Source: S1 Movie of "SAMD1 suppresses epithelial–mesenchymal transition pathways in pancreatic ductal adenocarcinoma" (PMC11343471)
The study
The authors use CRISPR/Cas9 to delete SAMD1, a protein that binds CpG islands, in human pancreatic cancer cell lines, and compare knockout with control cells in gene expression, shape, proliferation, adhesion and migration.

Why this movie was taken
It is the control half of a pair made for automated tracking of cell movement; the other movie shows SAMD1 knockout cells. The cells here are PaTu8988t control cells, which still have SAMD1. They were seeded sparsely on collagen-coated 6-well plates and imaged from the next day. Single panel, transmitted light (DIC, 10x objective, Zeiss LSM 780), greyscale; there is no fluorescent marker, so the relief-like shading is optical contrast and not a reporter. One picture every 10 min for a stated 24 h; the file has 140 frames, which at that interval is slightly over 23 h. No clock or scale bar is visible in the frames supplied.

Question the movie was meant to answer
How do individual control cells move and change shape on collagen over about a day, as a reference for cells without SAMD1?

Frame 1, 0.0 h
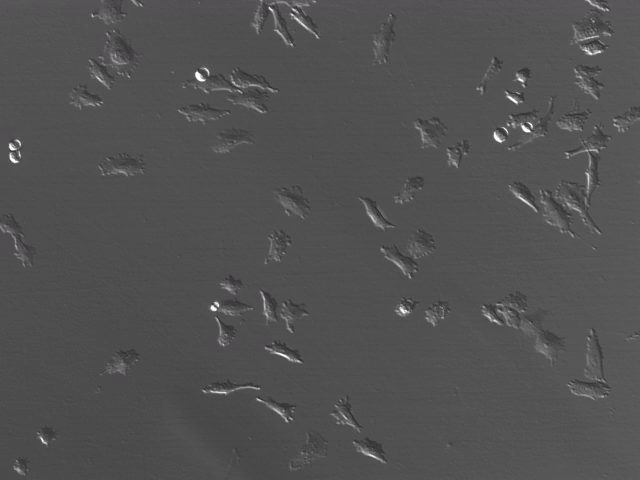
These human pancreatic cancer cells have attached to collagen and spread, mostly as single cells or loose clusters with much bare matrix between them. PaTu8988t derives from a liver metastasis and is known as a mesenchymal-like line with little E-cadherin. That fits the scarcity of tight epithelial islands here, although sparse seeding alone would also separate cells.

On collagen, such cells generally crawl by gripping the matrix through integrins, pushing actin-driven protrusions forward and using myosin contraction to pull up the rear. SAMD1 acts upstream, binding CpG islands and helping to set the expression of genes that can include those for adhesion and motility. These control cells retain it, so their paths and shape changes are the baseline for the knockout.

The population is already mixed in shape. Some cells are spindles with drawn-out ends, which suggests a front-rear axis, while others are broad, with knobbly margins of small protrusions or blebs, and probably lack a settled direction. A few are smooth, highly refractile spheres with little contact with the collagen. The touching pair at one edge of the field could be daughters of a recent division, but rounded cells may also be mitotic, poorly attached or dying. Whether they respread, and which cells actually migrate, one frame cannot show.

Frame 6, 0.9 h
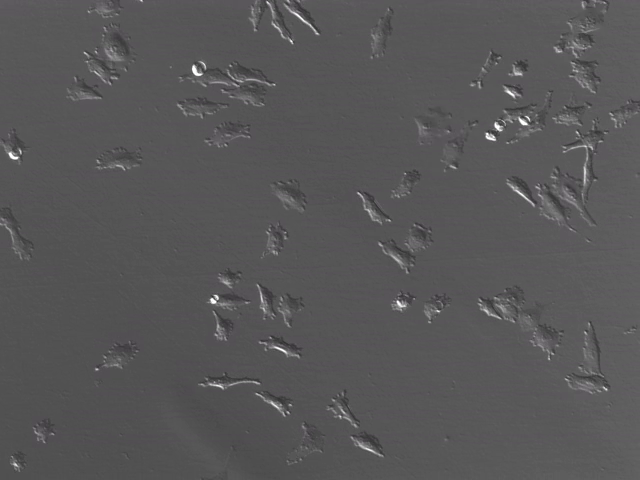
At least one rounded cell is completing mitosis. In the crowded group near the upper right, a large smooth sphere held its shape for most of the interval, then became two smaller, similar spheres between 0.7 and 0.9 h, as expected when the actomyosin ring cleaves a rounded cell.

The touching pair at the field's edge is regaining grip on collagen: one member elongated within about 10 min, and by 0.5 h a flattened cell with small protrusions lay beside or under a remaining refractile body. Post-mitotic respreading would fit, but the partner's lag leaves a poorly attached or dying cell possible.

Two neighbouring knobbly cells have flattened into broad, low-relief sheets, one lengthening, probably through Rac- and Arp2/3-driven lamellipodia. A flat cell near the lower right did the reverse, becoming knobbly, so these look like interchangeable states. Most others reshaped their edges with little net travel; the small shift shared by all cells is stage drift.

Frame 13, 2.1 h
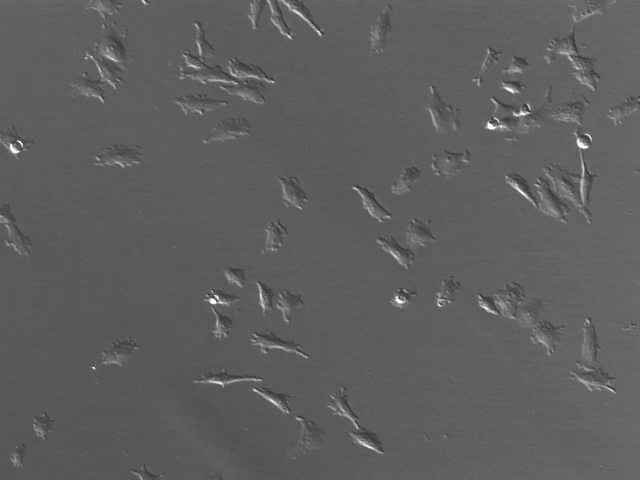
Proliferation is interrupting migration. Beside the upper-left group, a refractile sphere split into two bodies by 1.0 h, and by 2.1 h both had flattened, one becoming a slender spindle. This is convincing cytokinesis followed by rapid regripping of collagen. At upper right, a branched, well-spread cell rounded into a smooth sphere between 1.4 and 1.7 h, leaving thin processes. This is probably mitotic entry, with adhesions released and cortical tension raised; division has yet to confirm it.

The paired daughters in the crowded upper-right group are recovering out of step. Both stayed compact for about an hour; then, between 1.9 and 2.1 h, one flattened onto collagen while its sister stayed round. A third refractile body beside them was there from the start and has neither divided nor spread, so it is probably a poorly attached or dying cell riding on its neighbour.

The two broad sheets touched, then separated: one narrowed into a tapered, polarised shape while the other moved away. Contact inhibition of locomotion could explain this, but so could chance. Most other cells still reshape more than they travel.

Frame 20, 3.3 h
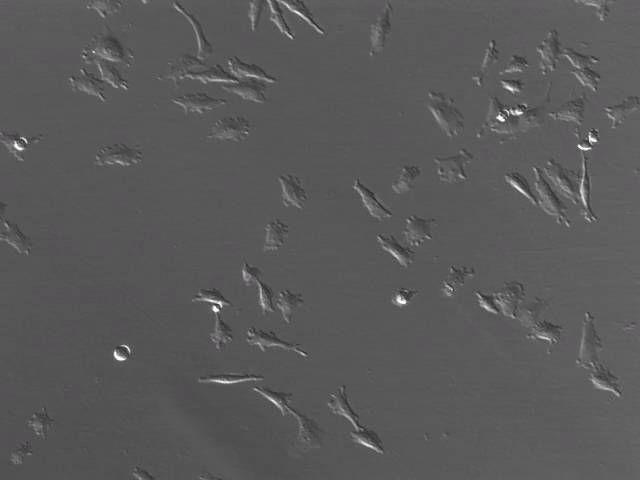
Mitosis keeps drawing single cells out of migration, and the rounded cell at upper right has now divided, confirming the suspected mitotic entry. It stayed a smooth sphere until about 2.9 h, became two bodies by 3.1 h, and by 3.3 h the daughters' outlines were roughening, perhaps as they begin to regrip collagen. Rounding to cleavage took roughly 1.5 h. An isolated, flat, tailed cell at lower left rounded between 2.4 and 2.8 h and probably follows, though it has not divided.

Two refractile bodies in the crowded upper-right group now lie close together over broad, spread cells, but they are not sisters. One is the lagging daughter, still round more than 2 h after cleavage although its sister has already flattened; the other is the body present since the first frame. Slow respreading fits the daughter, and a dying or poorly attached cell fits the older body.

Among interphase cells, a slender one at upper left extended a long process away from its cluster. A knobbly cell stretched between opposing arms, then contracted with little net travel, probably because competing protrusions prevented one stable front.

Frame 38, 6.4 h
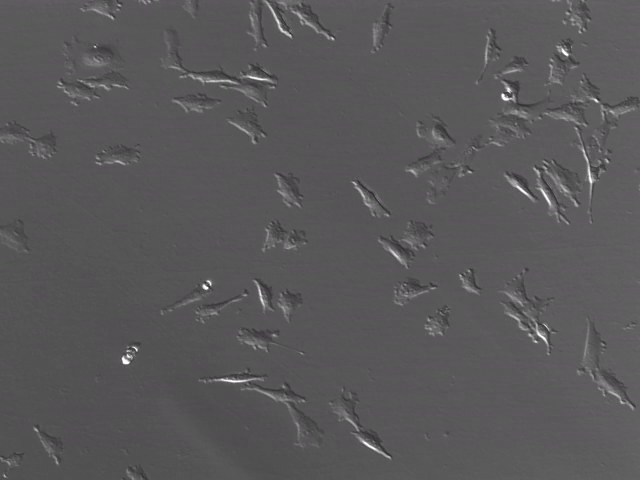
Touching cells now rearrange more than before, joining loosely without forming compact islands. In the upper-right group, several broad cells spread toward one another and by 5.4 h formed a thin, branched chain. Farther down, a knobbly cell elongated until it met the front of a small cluster at 5.4 h; by 5.9 h both partners had pulled apart and shortened, a second encounter consistent with contact inhibition of locomotion. Near the centre, one cell left a neighbour at about 4.0 h and crawled to another within the next hour. Another shortened its body but trailed a thin tail, probably because rear adhesions release slowly.

The daughters from the upper-right division had regripped collagen by about 4.8 h. At the left edge the refractile partner flattened by 4.1 h, and two spread cells lie side by side, favouring slow respreading over death. The lagging daughter in the crowded group did the same, stretching at 5.4 h and lying flat by 5.7 h, more than 3 h after its sister. The older refractile body above it has still not spread.

The lower-left sphere stayed round for over 3 h, then became unevenly lobed from 6.0 h: delayed cytokinesis or death-associated blebbing remain possible.

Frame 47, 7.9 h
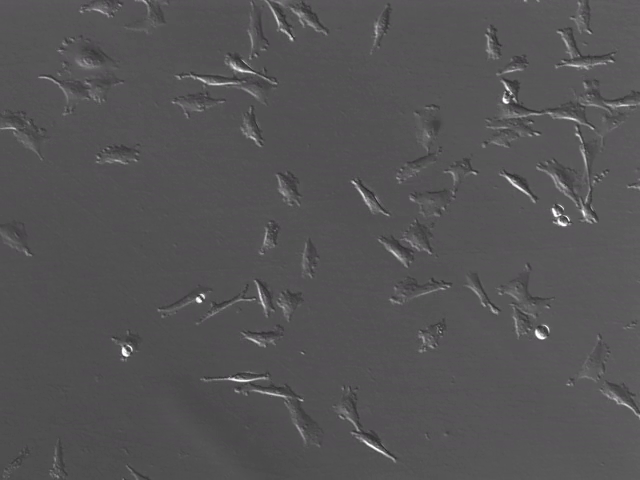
Two more cells leave migration to round up for mitosis, and one divides. In the right-hand group, a spindle beside a broad cell drew into a teardrop by 7.3 h, released its tail to become a sphere by 7.6 h, then formed two bodies by 7.9 h. That is under an hour, faster than the earlier division. A cell in the lower-right cluster rounded similarly and remains an undivided sphere.

The lobed lower-left sphere now has a flattened, knobbly cell beside one refractile body. This favours late cytokinesis with unequal respreading over whole-cell death, though the round partner could still be failing. Rounding does not always mean division: at upper right, a spindle drew in against its neighbour into a compact, refractile body by 6.4 h, then stretched out again by 7.4 h, leaving the same two cells.

Contacts remain temporary: a central touching pair separated by 6.9 h and one member became a spindle, while an end cell left the upper-left chain and crawled away. The cell trailing a thin tail lost it, probably as rear adhesions finally yielded to myosin contraction.

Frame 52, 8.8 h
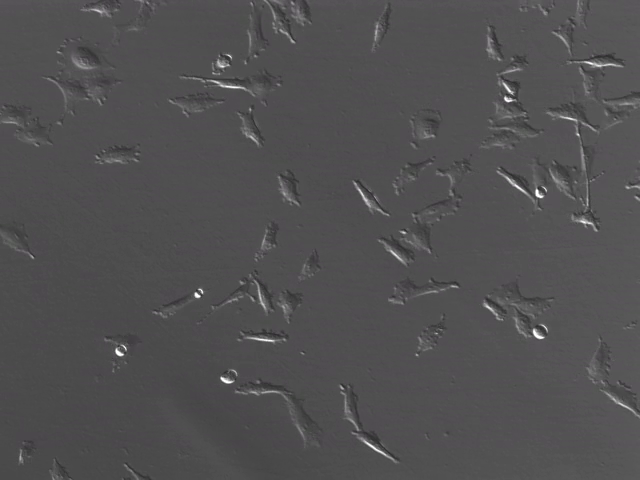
The newest pair of daughters is returning to collagen unequally. Within about 10 min of cleavage, one of the two bodies right of centre lost its refractile outline, and by 8.3-8.5 h it had become a thin sheet pushing up between its neighbours. Its partner stayed spherical and moved with it, perhaps still tethered by a midbody bridge. The lower-left pair is still similarly mismatched, so uneven respreading looks common here, though failing partners remain possible.

Two more spindles probably enter mitosis. One pulled its tail free of the upper-left cluster within 10 min and was compact by 8.3 h; its outline stays knobbly, with a bleb-like lobe at 8.8 h, and it has not cleaved. The other, in the lower cluster, drew in its long ends through a teardrop into a sphere. The lower-right sphere remains undivided.

Contacts also break abruptly: in the right-hand chain, a bridging process still attached at 8.6 h had retracted by 8.8 h, and a spindle detached from a neighbour and shortened against a cluster. Release of myosin-generated tension would explain such fast recoil.

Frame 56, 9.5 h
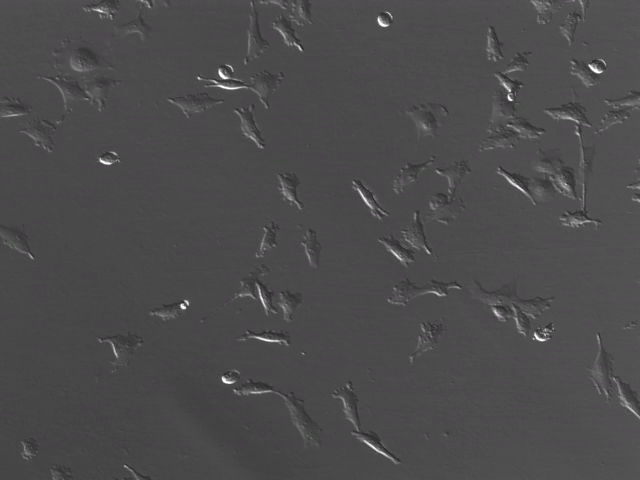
Mitotic entry is drawing in more spread cells, while earlier divided cells finish regaining collagen. The isolated spindle at the top passed through a teardrop and was a sphere by 9.2 h; another at upper right pulled in its tail and rounded beside a flat neighbour by 9.5 h. The lone knobbly cell at left condensed within the last 10 min, so it probably follows. Adhesion disassembly plus RhoA-driven cortical tension would explain such quick rounding. The compact cell at upper left has lost its knobs and is now a smooth, undivided sphere.

The lagging daughter right of centre stayed round until 9.2 h, then flattened by 9.3 h. Its delay therefore looks like slow respreading rather than failure. The lower-left refractile body also flattened, though I cannot now resolve two separate cells there.

The lower-right sphere became strongly lobed at 9.3 h, which could be blebbing cytokinesis or death. Meanwhile, the square cell near the centre spread a fan-shaped margin, probably a lamellipodium establishing a front.

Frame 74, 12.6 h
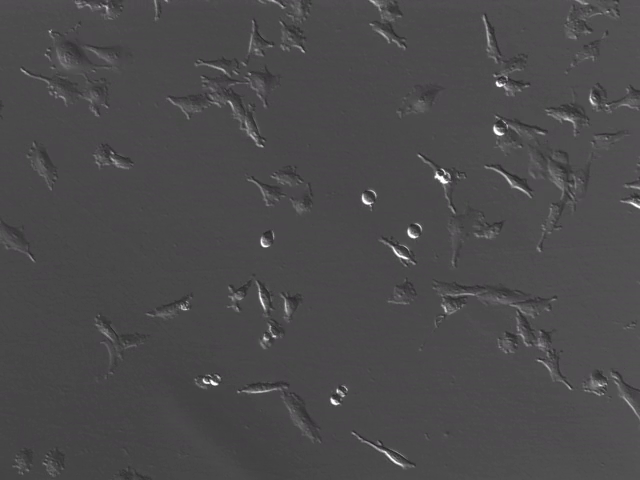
Mitosis now dominates, with several rounded cells confirmed as dividing. The central cell shows the cycle best: it released collagen and was a sphere by 10.5 h, was two knobbly bodies joined at a narrow waist by 11.6 h, and by 12.1 h both had flattened, still joined by a thin strand, possibly the midbody bridge. Rapid integrin re-engagement would allow this.

The top and upper-right spheres had divided by 10.0 h. The left knobbly cell also gave two bodies, which respread unequally. In the upper-left cluster, a second sphere appeared as the adjacent spindle vanished, and both mothers cleaved by about 10.5 h; their lobed bodies later spread among the neighbours. The lower-right lobed cell became two bodies by 9.7 h that spread one after the other, favouring blebbing cytokinesis over death.

Timing varies: the lower-left sphere took about 2.4 h to cleave, at 11.1 h, and its daughters stay compact and blebbing, while two other lower cells formed two bodies within about 30 min of rounding. Two central spindles are now spheres, one trailing a probable retraction fibre. Such clustering might reflect partial synchrony after plating, or chance.

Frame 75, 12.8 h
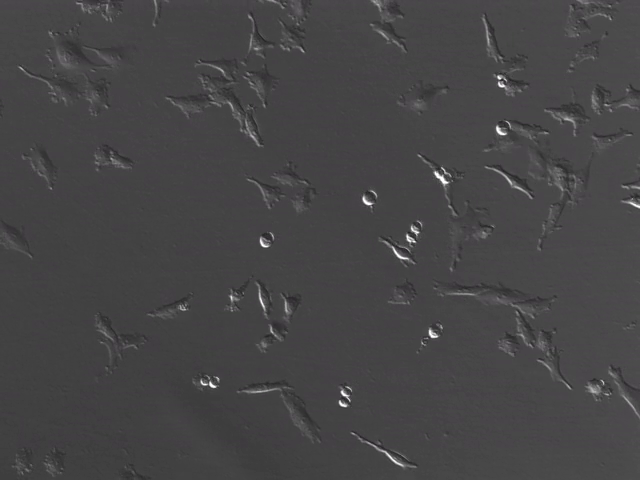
One of the central spheres has now cleaved: within 10 min the smooth, rounded cell beside the short spindle became two touching, similar bodies, as expected when an actomyosin ring constricts the equator. The nearby sphere with the retraction fibre is still undivided, and the teardrop cell to its left has finished rounding, so it is probably entering mitosis.

The fastest change is a lost contact. The knobbly, tailed cell under the long bridging cells let go of them, shifted by more than its own width toward its tail and condensed into a refractile body with a beaded process. Myosin tension pulling against the still-attached tail would explain recoil in that direction. Mitotic rounding could have triggered the release, but simple detachment is equally possible.

Recovery continues elsewhere: the paired bodies in the lower central cluster flattened onto collagen, as did a teardrop cell at upper right. Most spread cells barely moved.

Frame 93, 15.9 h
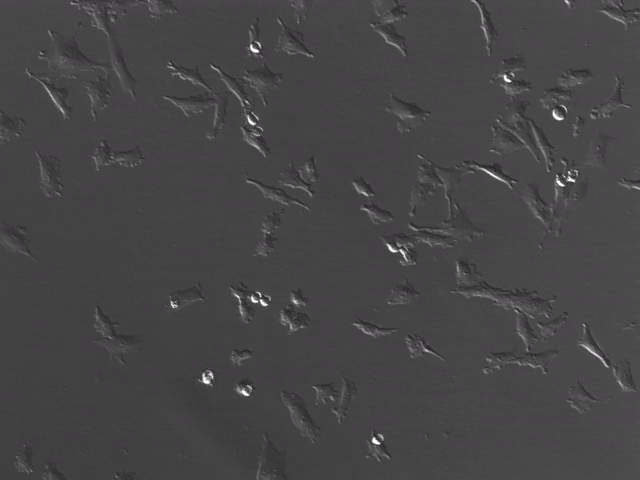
A wave of mitosis runs through the field, and many divided cells regrip collagen within about an hour. Three neighbours in the lower central cluster rounded between 12.9 and 14.0 h but cleaved out of step: the right one by 14.3 h after only about half an hour, the left one by 14.5 h after more than an hour, and the middle one by 15.0 h. Such variation could reflect differing waits for the spindle checkpoint.

The cell that let go of its bridging neighbours was a smooth sphere from 12.9 h and two bodies by 13.6 h, so that contact loss probably accompanied mitotic rounding. Its daughters blebbed, flattened and crawled apart by 15.4 h, showing migration resuming. In contrast, the daughters left of centre remained knobbly and side by side, not yet visibly polarised.

The central sphere with the retraction fibre also divided, as did the short spindle and, at lower left, another spindle that was two bodies by 15.2 h. Unequal respreading recurs in the topmost and bottom pairs. The older compact bodies beside that new pair have not spread nearly 5 h after cleavage, so failed respreading or death is possible there.

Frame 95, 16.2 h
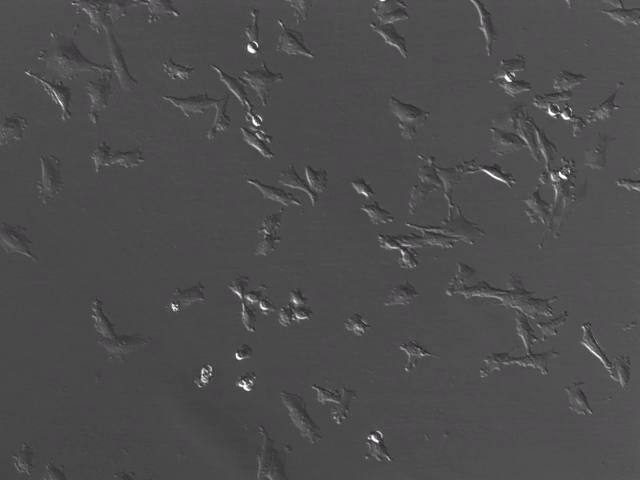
Single cells are abruptly giving up their adhesions while others divide and regrip collagen. The isolated central spindle pulled in both ends within 10 min, drawing toward one of them, and stayed a knobbly, compact body. A spindle in the upper-left cluster recoiled from its neighbours just as quickly. Myosin contraction overcoming weakened adhesions would explain both; neither has become a smooth sphere, so mitotic entry is only one possibility.

The upper-right sphere did cleave, forming two bodies by 16.1 h that then moved slightly apart. Earlier pairs are flattening, including the refractile one beside the forked cell left of centre, where knobbly protrusions replaced smooth outlines by 16.2 h.

The tailed cell right of centre pushed out a second arm while keeping its tail, so its polarity is probably being reset. The compact lower-left bodies became more lobed without spreading, and the small cell beside them rounded up. Blebbing is common in both mitotic exit and death, so slow recovery and cell death both remain open for those bodies.

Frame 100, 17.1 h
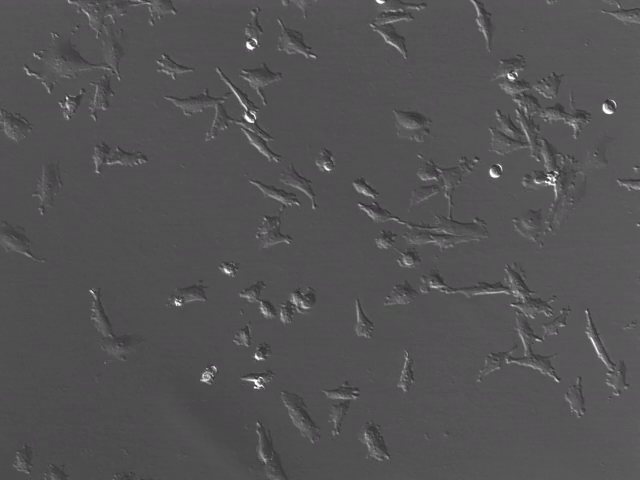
Mitotic entry and contact breakage continue, but some contracted cells quickly return to migration. The spindle at the end of the right-hand chain detached, shortened to a lens and was a smooth sphere by 16.9 h; a tailed cell at upper right did the same by 16.7 h. Both are probably entering mitosis, with adhesion release and rising cortical tension, though neither has cleaved.

The isolated central cell that pulled in its ends re-extended into a tapered, tailed shape by 17.1 h, so its collapse was not mitotic entry and fits a repolarising crawler. The star-shaped cell below it likewise resolved its competing arms into a spindle.

The lower central cluster is dispersing: one member broke away upward by 16.6 h and compacted, while another recoiled downward. The knobbly cell under the bridging cells also pulled away, still joined to its partner by a thin strand.

Recently divided pairs at upper right and at the bottom flattened onto collagen. At lower left, one daughter of the 15.2 h division spread a flat, elongated body by 16.6 h while its sister stayed round, another case of unequal respreading. The older pair beside them, cleaved at 11.1 h, is still compact and lobed.

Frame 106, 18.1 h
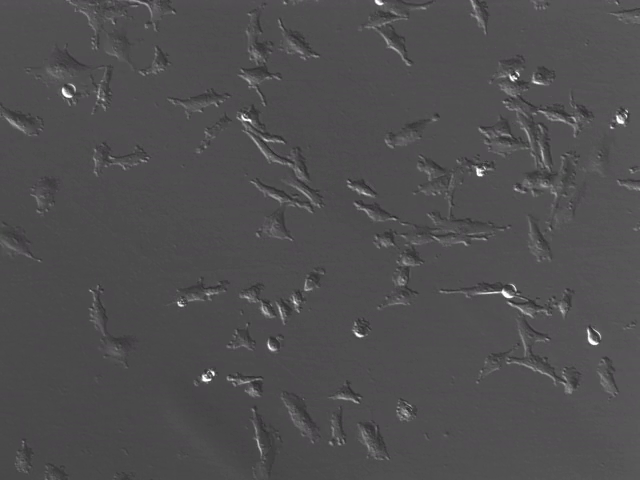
Both cells suspected of entering mitosis have now divided. The rounded cell beyond the right-hand chain cleaved by 17.3 h and the upper-right one by 17.6 h, within about an hour of rounding. The first pair stayed compact and refractile, and only now do flattened processes appear beside it. The upper-right daughters are lobed but not yet spread, probably because cortical tension relaxes before new adhesions carry load.

More cells are giving up collagen. A small knobbly cell in the upper-left cluster became a smooth sphere by 17.4 h, the cell at the end of the long bridging spindle rounded by 18.0 h, and the long lower-right spindle held its shape until 17.8 h before collapsing into a teardrop. All three probably enter mitosis. Two tailed cells lower down compacted but stayed knobbly, so contractile collapse is equally possible.

Among migrating cells, the bridging spindle lost its far partner by 17.3 h, and a broad cell at right narrowed into a spindle, suggesting it polarised.

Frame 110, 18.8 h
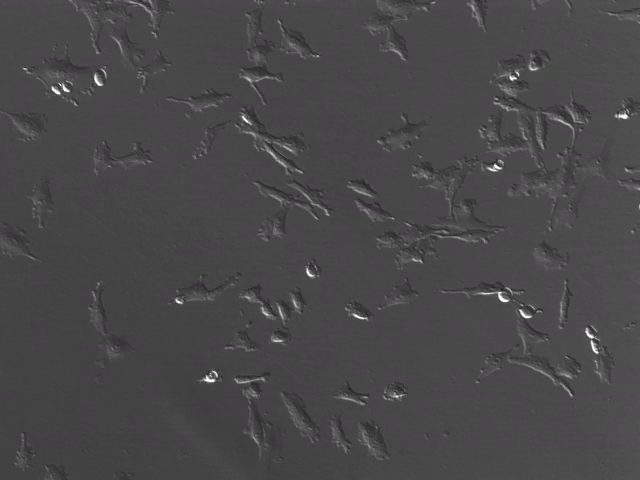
Mitosis is completing in two cells and probably beginning in others. The upper-left sphere became two bodies by 18.5 h and the lower-right teardrop rounded and cleaved by 18.8 h, confirming both as mitotic. The sphere on the bridging spindle remains undivided after about 0.8 h, while its neighbour drew in to a second sphere, leaving thin processes that are probably retraction fibres. The spindle beside the upper-left daughters also shortened into a smooth oval; neither has divided.

The two compacted, knobbly cells lower down never became smooth spheres. One broadened, then elongated by 18.8 h, so contractile collapse now fits it better than mitotic entry.

In the central chain, the middle cell pulled upward on a tether that thinned by 18.5 h and was gone by 18.8 h, freeing the lower cell. Myosin tension against a weakening contact would explain this. Above, a bridging cell pushed out a broad flap, probably a lamellipodium, while a tapered cell farther right shortened and broadened, showing that polarity here is reversible.

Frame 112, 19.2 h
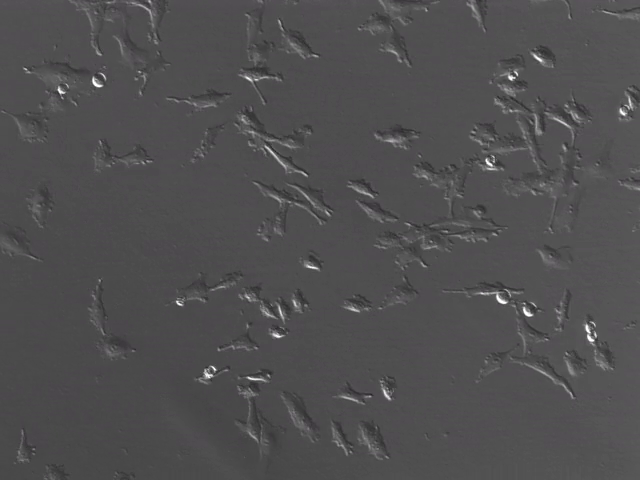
Daughter cells are regripping collagen one at a time, while two suspected mitotic cells remain uncleaved. In the upper-left cluster, one of the paired bodies lost its refractile outline by 19.2 h as a flat, knobbly cell appeared beneath the pair; its partner is still round. At the right edge, one body has also spread while its neighbour stays compact. At lower left, the bodies that have stayed refractile since about 11 h are pushing out thin, flat processes, so they are at last gaining grip and are not simply dead. The two spheres near the bridging spindle have not divided, the older after about 1.2 h, while the upper-left oval has become a true sphere, strengthening the case for mitotic entry.

Protrusion is also proving reversible. The broad flap on the central bridging cell collapsed to a small knob within the last 10 min, so it did not establish a lasting front. The isolated cell above it withdrew its upper arm and elongated sideways, suggesting repolarisation. In the right-hand group, a vertical cell beneath an arched process drew up its lower end and shortened markedly by 19.0 h, probably by myosin contraction, while a longer neighbour kept its thin link to the bent process above.

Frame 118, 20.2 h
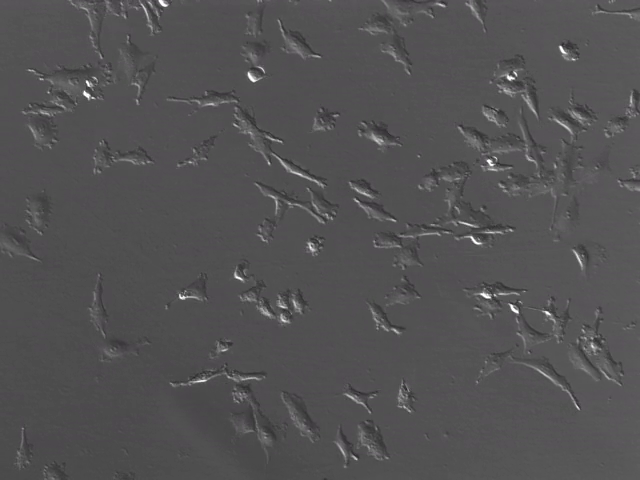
All three suspected mitotic cells have divided. Both spheres near the bridging spindle cleaved by 19.5 h, although one rounded much earlier, and the upper-left sphere by 19.7 h. One pair by the spindle moved apart on a thin strand that persists at 20.2 h, probably a midbody bridge; the other has a flat, knobbly cell beneath it, so one daughter may be spreading first. The tailed cell at upper centre kept its shape until 19.9 h, then rounded by 20.2 h, and is probably a new mother.

The slowest recovery so far is also complete. The compact lower-left bodies, refractile since cleavage at 11.1 h, lost their rounded outline and lay as a long spindle on collagen by 19.9 h. At least one product of that division therefore stayed viable through more than 8 h without spreading.

Migration is more directed in two cells. The isolated flat cell at right advanced behind a broad, thin margin, probably a lamellipodium, with its thick body compressed into a crescent at the rear. A cell beneath the bridging cells slid steadily along them, perhaps using them as a track. In the upper central cluster, one member broke free by 19.5 h and contracted into a knobbly, unpolarised cell.

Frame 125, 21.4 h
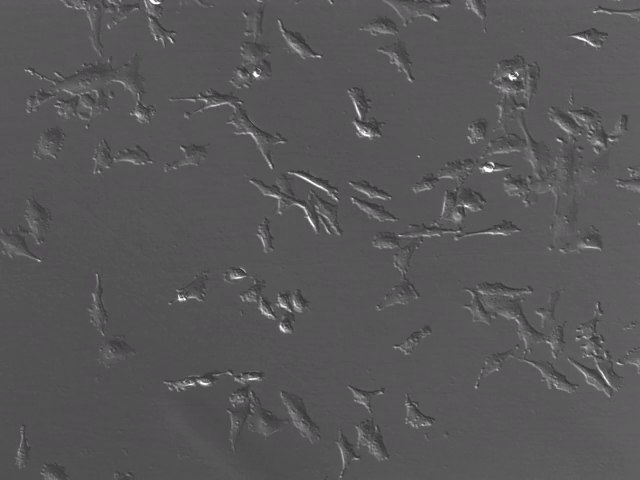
The last suspected mitotic cell has divided, and earlier daughters are settling onto collagen. The upper-centre sphere cleaved between 20.7 and 21.1 h, and knobbly, flattened cell margins surround a remaining refractile spot by 21.4 h. Both pairs near the bridging spindle spread into broad, contacting cells by about 21.1 h, and the thin strand vanished by 20.5 h, compatible with a midbody bridge breaking. The upper-left pair also flattened, so all three divisions ended in readhesion.

Collapse and repolarisation remain linked. A spindle below centre contracted within 10 min, stayed compact until 21.1 h, then re-extended along a different axis, without dividing. The isolated cell at right lost its broad margin and also compacted by 20.5 h before respreading, so its directed run was brief.

Compact cells can still travel: one below the central cluster moved up, joined it by 20.7 h and elongated. Two isolated neighbours met and remain touching at 21.4 h, showing that contact need not trigger immediate repulsion.

